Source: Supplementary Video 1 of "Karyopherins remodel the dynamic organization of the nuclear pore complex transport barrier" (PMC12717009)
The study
The authors use high-speed atomic force microscopy (HS-AFM), in which a nanometre-sharp tip gently taps a sample in buffer, to look into the central channel of nuclear pore complexes (NPCs) isolated from budding yeast. The channel holds intrinsically disordered FG domains anchored to the surrounding ring-like scaffold. Some NPCs also contain a dense structure called the central plug (CP).

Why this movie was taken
It is the close-up view of a wild-type NPC that has a CP (+CP WT). There is one panel and no fluorescent label; colour is height in nm, from black/dark blue (low, -20) through cyan, green, yellow and red to white (high, 5), set relative to the scaffold. The magenta arrowhead marks the CP. Recorded over 69 x 69 nm at 150 ms per frame, then cropped, smoothed and enlarged; played in real time, clock 0.00 to 9.90 s. Scale bar 10 nm. Each image is built line by line (fast axis horizontal), so different lines are from slightly different times.

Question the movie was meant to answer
What do the CP and the material around it in the channel look like over time, and do they change?

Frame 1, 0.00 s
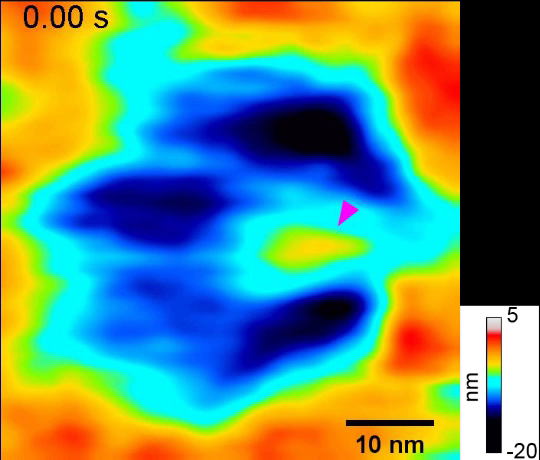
A nuclear pore complex from budding yeast is seen end-on: the scaffold nucleoporins form the raised rim, and they enclose a central channel about 45 nm across. FG nucleoporins are anchored to this wall and send disordered, Phe-Gly-rich chains into the channel. Other work shows that these chains hinder large inert molecules, while transport receptors (karyopherins) bind the FG repeats briefly and carry cargo through [PMC10212546]. The identity of the central plug is debated: it may be cargo and receptors caught in transit [an option raised for frog pores in PMC6238600], condensed FG domains, or a mixture. With no label, height alone cannot decide, so the experiment asks whether the plug and its surroundings hold still or rearrange within fractions of a second.

At the start, the channel is unevenly filled. The plug's crest reaches to within 1–2 nm of the rim's typical height. It sits about 10 nm off-centre and spans roughly 13 by 5 nm, although its length along the fast scan axis may partly reflect motion during scanning. A lower shoulder surrounds it and continues to the nearest wall, probably FG chains, perhaps with bound receptors. Thinner ridges separate several deep pockets, the deepest beside the plug, where the tip meets little resisting material. One frame cannot show whether these links and pockets are lasting structures or momentary chain arrangements.

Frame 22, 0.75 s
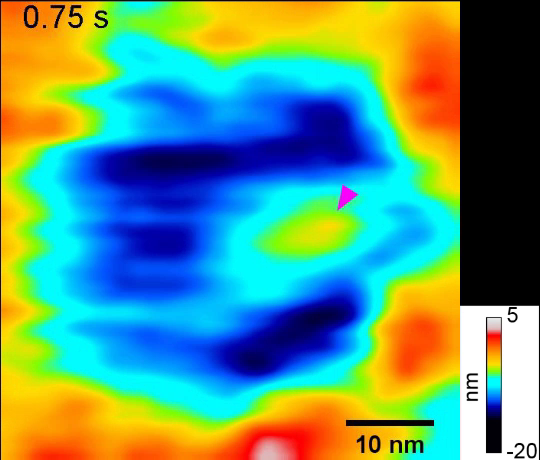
The plug stays as one compact body on the same side of the channel, while the thinner material around it keeps rearranging. Its crest is not rigid: it shrinks and sinks by 1–2 nm between 0.15 and 0.45 s, regains that height by 0.60 s, and wanders by only a few nanometres sideways. The plug is therefore probably held loosely by surrounding chains, moving up and down or deforming, although uneven tip compression could contribute.

The ridge separating the two upper pockets has given way to a continuous trough, another ridge now crosses below, and the deepest pocket has partly filled. A shallow groove also cuts into the shoulder between plug and nearest wall, so that connection varies. These links look momentary, as expected if FG chains, perhaps with bound receptors, continually make and break weak contacts. In other work a single FG–receptor contact is thought to last only microseconds [PMC10212546], far less than one 150 ms scan, so each ridge is probably an average or a line-by-line sample of many chain positions rather than one strand. No plug departure is seen, and its composition remains unresolved.

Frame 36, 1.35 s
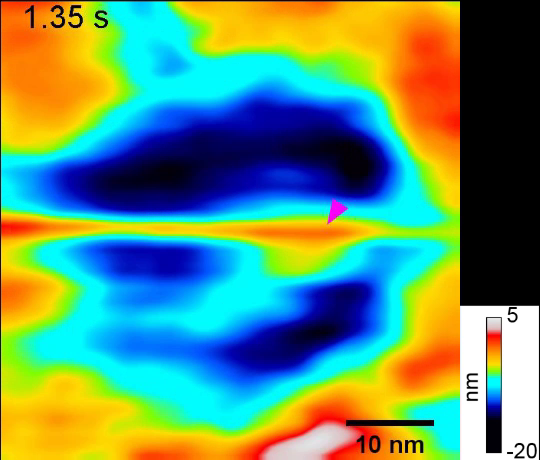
The plug keeps its place on one side of the channel but changes shape from scan to scan, as a soft or loosely tethered body would. Its crest shifts a few nanometres toward the channel centre at 0.90 s, is low and uneven at 1.05 s, then becomes rounder and taller by 1.20 s. Tilting, chain rearrangement on its surface or exchange of bound material could each produce this.

Around it, a low bridge reaches from the plug to the far wall at 0.90 and 1.05 s, then is replaced by a pocket at 1.20 s, so this contact lasts only a few tenths of a second. The pockets beyond the plug merge into one deep trough by 1.35 s, probably because FG chains have moved aside or collapsed toward the wall. The pocket on the plug's other side keeps recurring, so the rearrangement is uneven.

The straight high band at 1.35 s follows the scan lines right across the channel and onto the rim, so it is probably a brief tip disturbance, not a strand; it hides the plug's true height.

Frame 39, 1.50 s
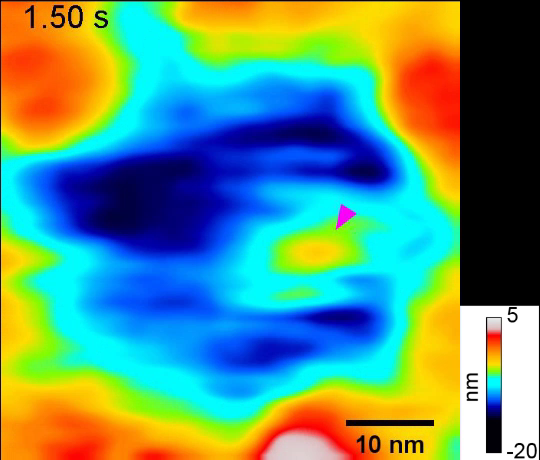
The plug has outlasted the disturbance: with the high band gone, it is again a compact body on the same side of the channel, its crest roughly 10 by 6 nm and only 1–2 nm below the rim's typical height. This supports reading the band as a tip event rather than a strand, and shows that it did not dislodge the plug. A shoulder now joins the plug to the nearest wall, and a smaller crest, about 2 nm lower, lies about 5 nm from the main one. That could be a lobe of the plug, a neighbouring FG cluster or receptor, or the plug shifting between scan lines.

The surrounding material has redistributed within one scan. Low ridges now divide the deep trough on one side of the plug and partly fill the pocket on the other, while the low bridge toward the far wall has sunk. FG chains, perhaps with bound receptors, have probably spread back into some spaces and withdrawn from others. The deep region toward the far wall remains open. The scaffold is not quite unchanged: the nearest rim on the plug's lower side reads 1–2 nm lower than in the previous scan, through local flexing or a residual tip effect.

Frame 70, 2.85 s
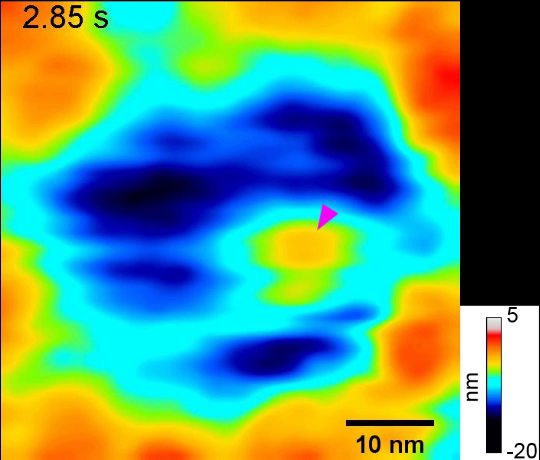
The plug is still held on the same side of the channel, but it behaves as a deformable, probably composite body. Its crest is broad and many-lobed at 1.65 s, thin and low at 1.80–1.95 s, and at 2.10 s spread over about 17 by 12 nm with three crests. It is oblique at 2.40 s and split in two at 2.55 s, then gathers by 2.70 s into one body that almost reaches the rim's typical height, and is round with an attached lower lobe at 2.85 s. Extra crests recur, some within about 4 nm of the one seen at 1.50 s, others on the opposite, upper flank (1.80, 2.10, 2.40 s). A single neighbouring cluster would not explain both places, so several mobile lobes, or the whole plug moving or tilting while it is scanned, fit better. The plug may also exchange contacts with nearby FG chains or receptors.

The FG material is redistributed around it: by 2.85 s a broad low mass joins the plug to the far wall, while the pocket between plug and nearest wall comes and goes. The trough and pocket flanking the plug persist but change shape, suggesting that chains sample some regions less often. The straight link at 2.55 s follows the scan lines and may be a tip disturbance.

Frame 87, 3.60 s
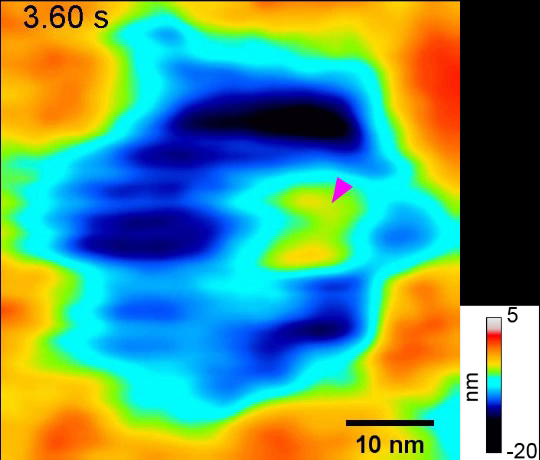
The plug stretches, compacts and splits without leaving its side of the channel. It draws out to about 12 nm with a lower crest at 3.00 s, gathers into one taller body by 3.15 s, becomes notched and oblique at 3.30 s, small and lower at 3.45 s, and ends as two crests about 6 nm apart joined by a lower bridge. Two-crested states keep alternating with single ones, which favours a flexible, possibly composite body over steady separation into two. The elongation runs across the scan lines, however, so movement of the whole plug during a scan could mimic it.

The pocket on the plug's lower flank shallows at 3.15 s, deepens at 3.30 s, is crossed by a ridge at 3.45 s and partly refills by 3.60 s. Meanwhile the deepest trough shifts from the far-wall side to the plug's upper flank. FG chains, perhaps with receptors, are probably redistributing around a retained plug. The low mass toward the far wall has partly sunk, so that link is not fixed either.

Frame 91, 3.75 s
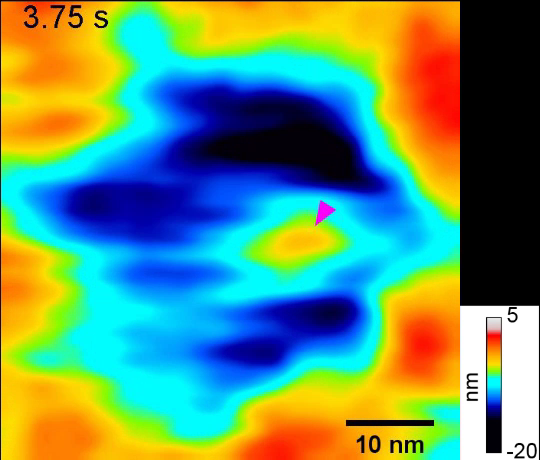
The plug has drawn back into one compact crest within a single scan, again without leaving its side of the channel. The two crests and their bridge are replaced by a body about 11 by 7 nm, centred between their former positions but closer to the lower one, and at most slightly taller. Rapid regathering fits lobes that remain flexibly associated and argues against lasting separation. The plug moving as a whole during the previous scan could still have produced the doubled crest.

The deep trough on the plug's upper flank has widened by several nanometres toward the plug and the nearest wall, into space next to where the upper lobe stood. FG chains, perhaps with receptors, have probably withdrawn there along with the lobe. A low shoulder still links the plug to the nearest wall, where the small pocket has shallowed. On the lower flank a ridge divides the pocket in two, so clearing is local and the channel is not emptying overall.

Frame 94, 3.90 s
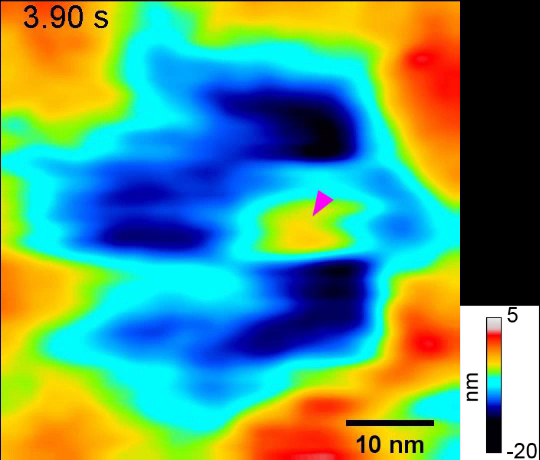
The plug stays on its side of the channel as a single body, but the space around it has reversed: material returns on its upper flank and clears from its lower flank. The trough that had opened above the plug narrows from both the plug side and the far-wall side. Below, the ridge dividing the pocket is gone, and the pocket deepens right up to the plug. FG chains, perhaps with receptors, have probably moved or remade contacts locally, so the clearing at 3.75 s was short-lived.

The plug itself shifts about 2 nm toward the refilled side and becomes blockier and slightly lower, with a notch facing the nearest wall. Loosely held lobes or a tilt could explain this. Its abrupt lower edge follows the scan lines, so plug or chains may have moved between lines.

A low arm now reaches from the far wall toward the channel centre, filling a former pocket, while a small pocket deepens between plug and nearest wall.

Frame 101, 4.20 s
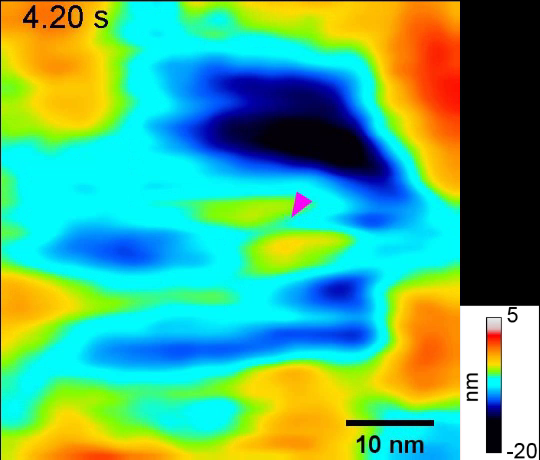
The channel's far-wall half fills within one scan, while the plug stays on its own side and again becomes two-crested. At 4.05 s the plug is a single oblique body, slightly taller and about 3 nm nearer its lower flank, and the low arm from the far wall has sunk beside a deep pocket. By 4.20 s broad, low material occupies most of that pocket, and a thin, higher ridge extends from the far wall. FG chains, perhaps with bound receptors, have probably spread or swung inward there. However, the lower wall also reaches about 5 nm further into the channel in this scan and the far-wall rim reads lower, so a tip effect across much of the image may exaggerate the filling.

A crest about 1 nm lower now lies about 5 nm from the main one, toward the channel centre. It could be a plug lobe, or a separate FG cluster or receptor from the newly filled region. It and the ridge run along the scan lines, so motion during scanning may exaggerate their length.

The lower pocket shallows in both scans and is divided by 4.20 s, whereas the upper trough deepens and reaches toward the nearest wall. Opposite changes on the two flanks again suggest local redistribution around a retained plug.

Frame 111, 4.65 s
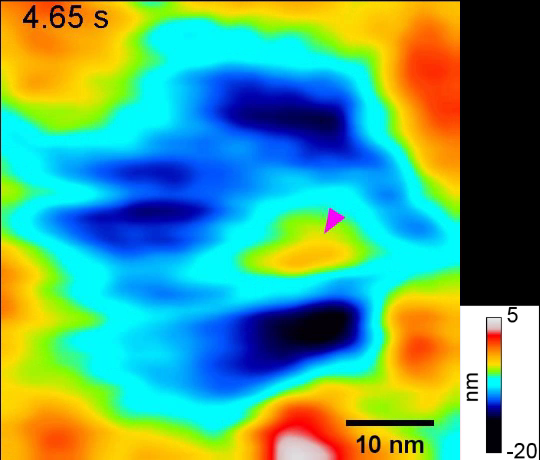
The plug makes its largest excursion so far, then returns. At 4.35 s it is a thin crest near its usual side, with two lower arms toward the far wall, one of them reaching it. By 4.50 s the tall material forms one body more than 20 nm long, with its crest about 10 nm closer to the far wall. At 4.65 s it is compact again, roughly 14 by 8 nm, back beside the nearest wall. Loose tethering by FG chains could allow this swing and recoil. Alternatively, the plug may have briefly fused with the far-wall material, moving the crest without moving the whole plug; the stretch follows the scan lines, so motion during scanning may exaggerate it.

The far-wall half, filled until 4.50 s, opens into pockets as the plug regathers, so the bridge was transient. The lower pocket deepens progressively, while the upper trough partly refills at 4.65 s. FG chains, perhaps with receptors, are probably redistributing rather than leaving the channel.

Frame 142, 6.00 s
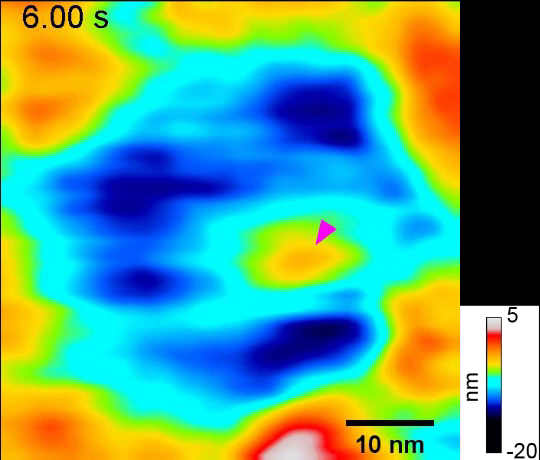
The plug is retained but does not keep a constant height: it sinks twice and recovers both times on its usual side. It tightens to about 10 nm across at 4.80 s and becomes oblique, with a faint satellite crest, by 5.10 s. At 5.25 s only a low, thin crest remains, about 2 nm lower, but one scan later, at 5.40 s, it is tall again. It sinks once more, by about 1.5 nm, at 5.70 s, is two-lobed at 5.85 s, and is broad and compact, about 14 by 8 nm and as high as the rim's typical level, by 6.00 s. A tethered body dipping, tilting or being compressed could do this; losing material and rebinding it within 150 ms is less likely but possible. Scan-line streaks at 5.25 s mean a tip disturbance may exaggerate the first drop.

The long swing of 4.50 s does not recur. The far-wall half opens by 5.10 s, partly fills at 5.55–5.70 s and reopens into separate pockets by 6.00 s, while both flanking deep regions persist but end shallower. FG chains, perhaps with receptors, therefore probably keep redistributing around a plug that repeatedly returns.

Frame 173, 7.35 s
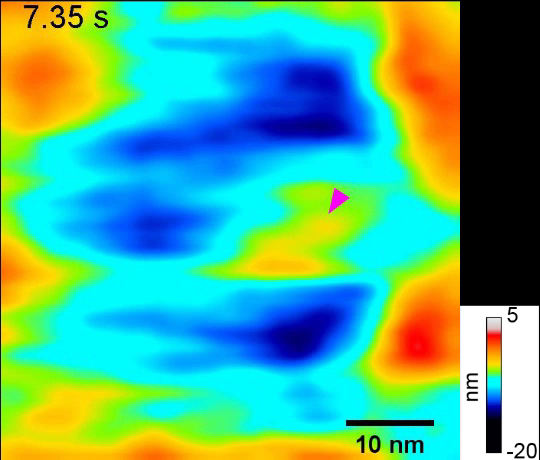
The plug stays on its side of the channel but goes from compact to drawn-out, with spreading and regathering in between. It is smaller, lower and nearer its upper flank at 6.15 s, oblique at 6.45 s and two-lobed at 6.60 s. At 6.90 s its crest narrows while both flanking deep regions partly fill and a broad low bridge reaches the far wall. One scan later the plug is larger, the upper trough is sharply deep and the lower pocket has reopened. At 7.20 s it is taller than in any earlier undisturbed scan, just above the rim's typical height, and a tapering neck joins it to the nearest rim. By 7.35 s it is an oblique chain of three joined crests, the one on its lower flank tallest. Material moving between the plug and the FG chains around it could do this, as could a flexible, composite body stretching; scan-line motion may lengthen individual crests.

The scaffold changes too at 7.20 s: the nearest rim beside the plug's lower flank rises by about 2 nm relative to the rest of the rim, while the rim below the channel falls by about as much. Flexing, tilting or an altered tip contact could explain this. The general lowering of the rim in these scans is less telling, because each scan has nearly the same average height, so a fuller channel makes the rim read lower.

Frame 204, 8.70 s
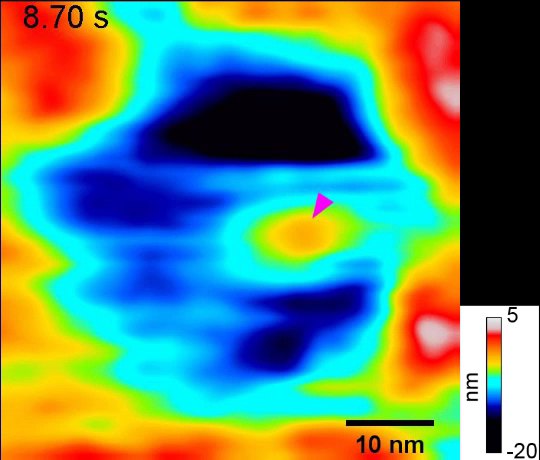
The plug regathers, splits and regathers again on its usual side, with large swings in height. The three-crested chain becomes one body at 7.50 s, is drawn out again at 7.65 s, and at 7.80 s is a compact body slightly above the rim's typical height, the tallest undisturbed state so far. It separates into two stacked crests at 7.95 s, is small and about 3 nm lower than its peak at 8.10 and 8.25 s, recovers by 8.40 s, and is a rounded body of about 13 by 7 nm at 8.70 s. Repeated regathering again favours lobes that stay associated, whatever the plug is made of. At 8.10 s a high streak along the scan lines runs from the far rim almost to the plug, so the tip may have struck or dragged loose material there.

The far-wall half opens into a broad pocket by 8.25–8.55 s, then partly refills. At 8.70 s the trough on the upper flank becomes the largest so far, about 25 nm long. FG chains, perhaps with receptors, have probably withdrawn toward the wall or the plug, whose low collar remains. The rim also reads higher in that scan, so a change in tip force or height reference may exaggerate the depth.

The scaffold has not returned to its earlier state: the rim beside the plug's lower flank stays 1–2 nm raised, and the rim below the channel stays about 1 nm low.

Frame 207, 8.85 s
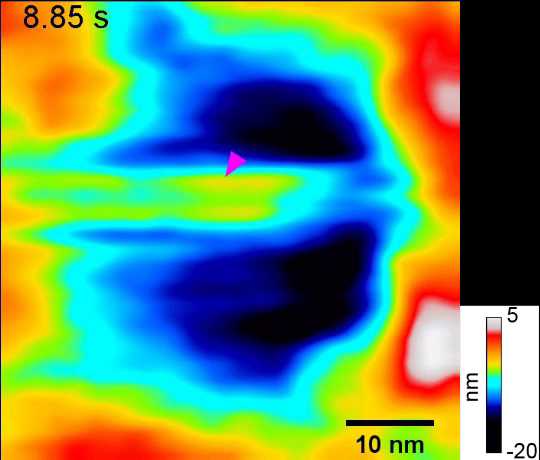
The plug swings away from its usual wall again, as it did at 4.50 s. Its tall material now centres about 8 nm closer to the far wall and 5 nm toward the upper flank, about 2 nm lower than before, and its former site has dropped by about 9 nm into a pocket. The shoulder to the nearest wall has thinned to a shallow gap, so that attachment is probably loose and reversible. A bridge almost as high as the plug joins it to the far wall. FG chains or receptors there may have caught the plug, or the plug may have spread into them.

The bridge's two parallel strips, about 3 nm apart, follow the scan lines, so motion or tip dragging could exaggerate its length. Unlike the band at 1.35 s, it stops short of the nearest wall.

The lower pocket deepens and widens into space the plug vacated, while the upper trough partly refills, shrinking mainly from its far-wall end. FG chains are probably redistributing around the displaced plug. In the same scan the rim beside the vacated site rises by a further 3 nm or so. Scaffold flexing, plug material left on the rim, or a disturbed tip could each link the two changes.

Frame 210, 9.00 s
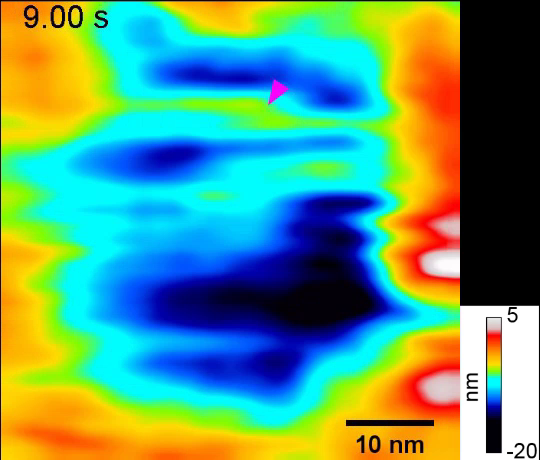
The plug loses its compact form in this scan, so the previous excursion is followed by spreading rather than the quick recoil seen after 4.50 s. The marked crest lies about 8–10 nm from its 8.85 s position, toward the upper flank and nearest wall, and is a thin, slightly lower ridge that nearly spans the channel. Two smaller, low crests lie below it. The plug may have unfolded into loosely joined lobes, or one mobile body may have been caught at several positions as the scan advanced. Ragged scan-line steps on the nearest rim make motion or tip disturbance a real possibility.

The upper trough, deep one scan earlier, is now largely filled, leaving shallow pockets. FG chains, perhaps with receptors, have probably spread there with the plug. The plug's usual site is now deep, as the lower pocket extends along the nearest wall, while a low ridge divides its far end. Material thus appears redistributed rather than lost, though the plug's identity is hardest to follow here.

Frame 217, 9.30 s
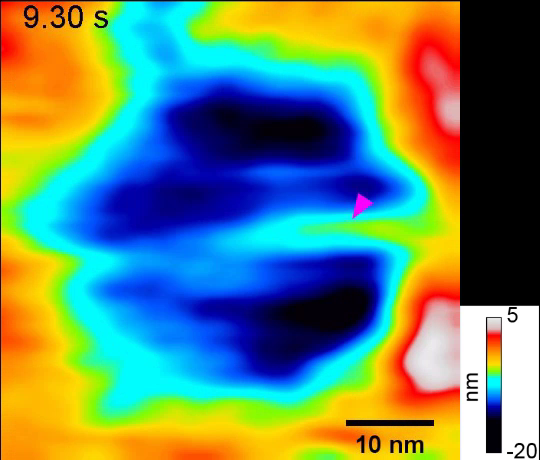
The plug regathers at the far wall, then appears back at its usual wall as a thin, low remnant. At 9.15 s the scattered ridges of 9.00 s are replaced by one tall body, almost level with the rim and fused with the far wall, while a deep channel opens along the nearest wall. Regathering suggests that the plug's parts stayed associated, although far-wall FG chains or receptors may contribute to this mass.

By 9.30 s the marked crest lies about 17 nm away, as a tapering tongue about 2 nm lower and joined to the nearest wall. The plug may have recoiled on its FG tethers and tilted or sunk; alternatively, the tongue may be another FG arm. The far-wall half has lowered and both flanks are deep, so less material is visible overall. That weakens my 9.00 s view of simple redistribution: material may have moved below the imaged surface, collapsed onto the wall or left. Whether the plug itself survives intact is unclear from this scan.

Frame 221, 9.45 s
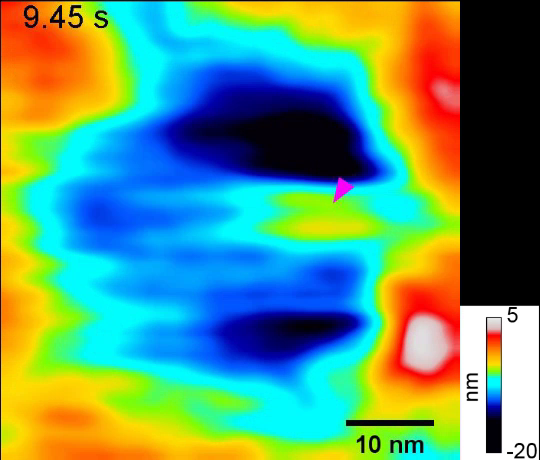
The plug regains height and bulk at its usual site within one scan, so the thin remnant at 9.30 s was probably a low or tilted state rather than its end. The tongue is replaced by a body roughly 13 by 6 nm, with a crest about 1 nm higher, still joined to the nearest wall by a lower neck. Recoil and righting of a tethered plug could do this, as could FG chains or receptors gathering there again. Its two stacked strips follow the scan lines, so they may be one moving body rather than two lobes.

Low material also returns across the far-wall half and between the plug and the lower pocket, which shrinks. This makes the lasting loss I considered at 9.30 s less likely: material had probably sunk or collapsed, then spread back. The upper trough instead deepens right up to the plug, as the thin ridge crossing it disappears, so refilling is local. The lower rim dips by a further 1–2 nm, perhaps by flexing or a tip effect.

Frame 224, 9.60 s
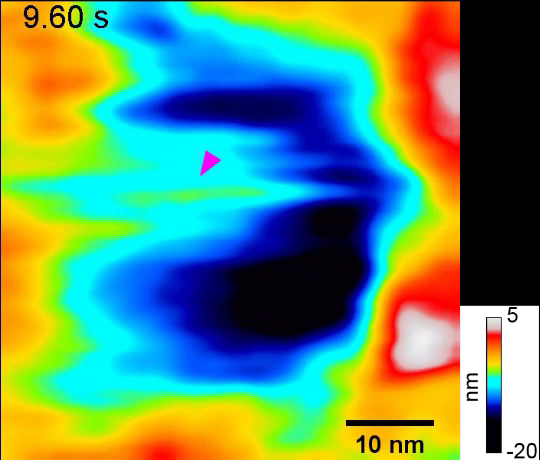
The plug leaves its usual site again and its material spreads against the far wall, so the recovery at 9.45 s lasted only about one scan. The marked crest now lies about 15 nm closer to the far wall, as a thin ridge 1–2 nm lower, on a broad low mass continuous with that wall. The former site is deep, and only a low, tapering neck points back toward the nearest wall. As at 9.15 s, far-wall FG chains or receptors may have caught a loosely tethered plug. Alternatively, the plug sank and an FG arm became the highest feature; the ridge follows the scan lines, so its length is uncertain.

The lower pocket expands into the vacated space, while the new mass fills much of the upper trough. FG chains probably shift with the plug, or close in around it. These repeated crossings mean my earlier picture of a plug held to one side no longer fits the last second. The lower rim has largely recovered.

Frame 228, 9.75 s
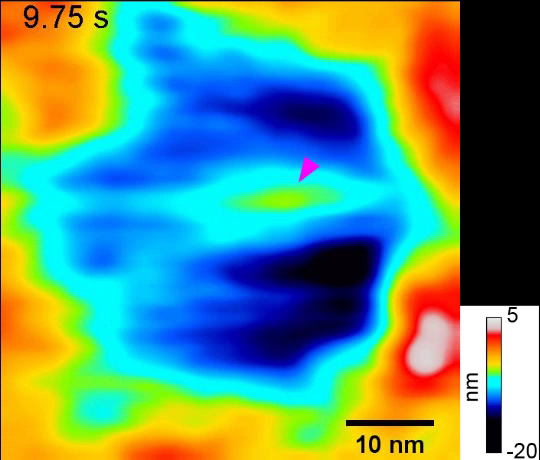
The plug, or the body identified as it, returns toward its usual wall within one scan, but not to its usual spot. Its crest now lies about 11 nm closer to that wall than at 9.60 s, slightly higher and tapered, roughly 13 by 3 nm, with a low neck reaching the wall. It stands about 5 nm toward the upper flank of where the plug sat for most of the movie, and that former site is still a pocket. Only a thinner, lower ridge points to the far wall, where the broad mass has sunk. Recoil on FG tethers after a weak far-wall contact let go could explain this, with the tethers or contacts now arranged differently. Alternatively, one FG arm sank as another rose. The crest is drawn out along the scan lines, so its length is uncertain.

The lower pocket, wide open at 9.60 s, shrinks and is divided by low ridges, while the upper trough shallows and its deepest part moves toward the nearest wall. FG chains, perhaps with receptors, have probably spread back into part of the vacated space. The plug therefore seems drawn back to one side of the channel rather than to an exact position.

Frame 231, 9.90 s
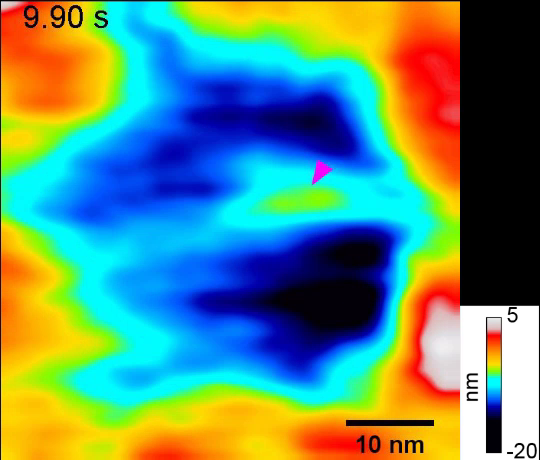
The plug moves further back toward its usual wall and becomes slightly more compact, continuing the return seen at 9.75 s. Its crest shortens from about 13 to 10 nm, at almost the same height, and its highest point moves roughly 3–4 nm toward the nearest wall, where the neck has broadened into a shoulder. It still stands about 5 nm toward the upper flank of its long-held site, which remains a pocket. FG tethers may be drawing it back, or chains may have gathered around its base.

The ridge toward the far wall breaks up into pockets, leaving only a low, diffuse link on the plug's lower flank. The upper trough lengthens and the lower pocket deepens again across a low dividing ridge. FG chains, perhaps with receptors, have probably collapsed toward the plug or walls, or dropped below the imaged surface.

Over the 9.9 s, the plug appears as a mobile, deformable body that kept to one site, with one brief excursion, until 8.70 s, then crossed the channel repeatedly and ended beside that site and 1–2 nm lower than at the start, amid contacts that change within a scan. Continuity through 9.00–9.60 s is uncertain, and height cannot reveal its composition.

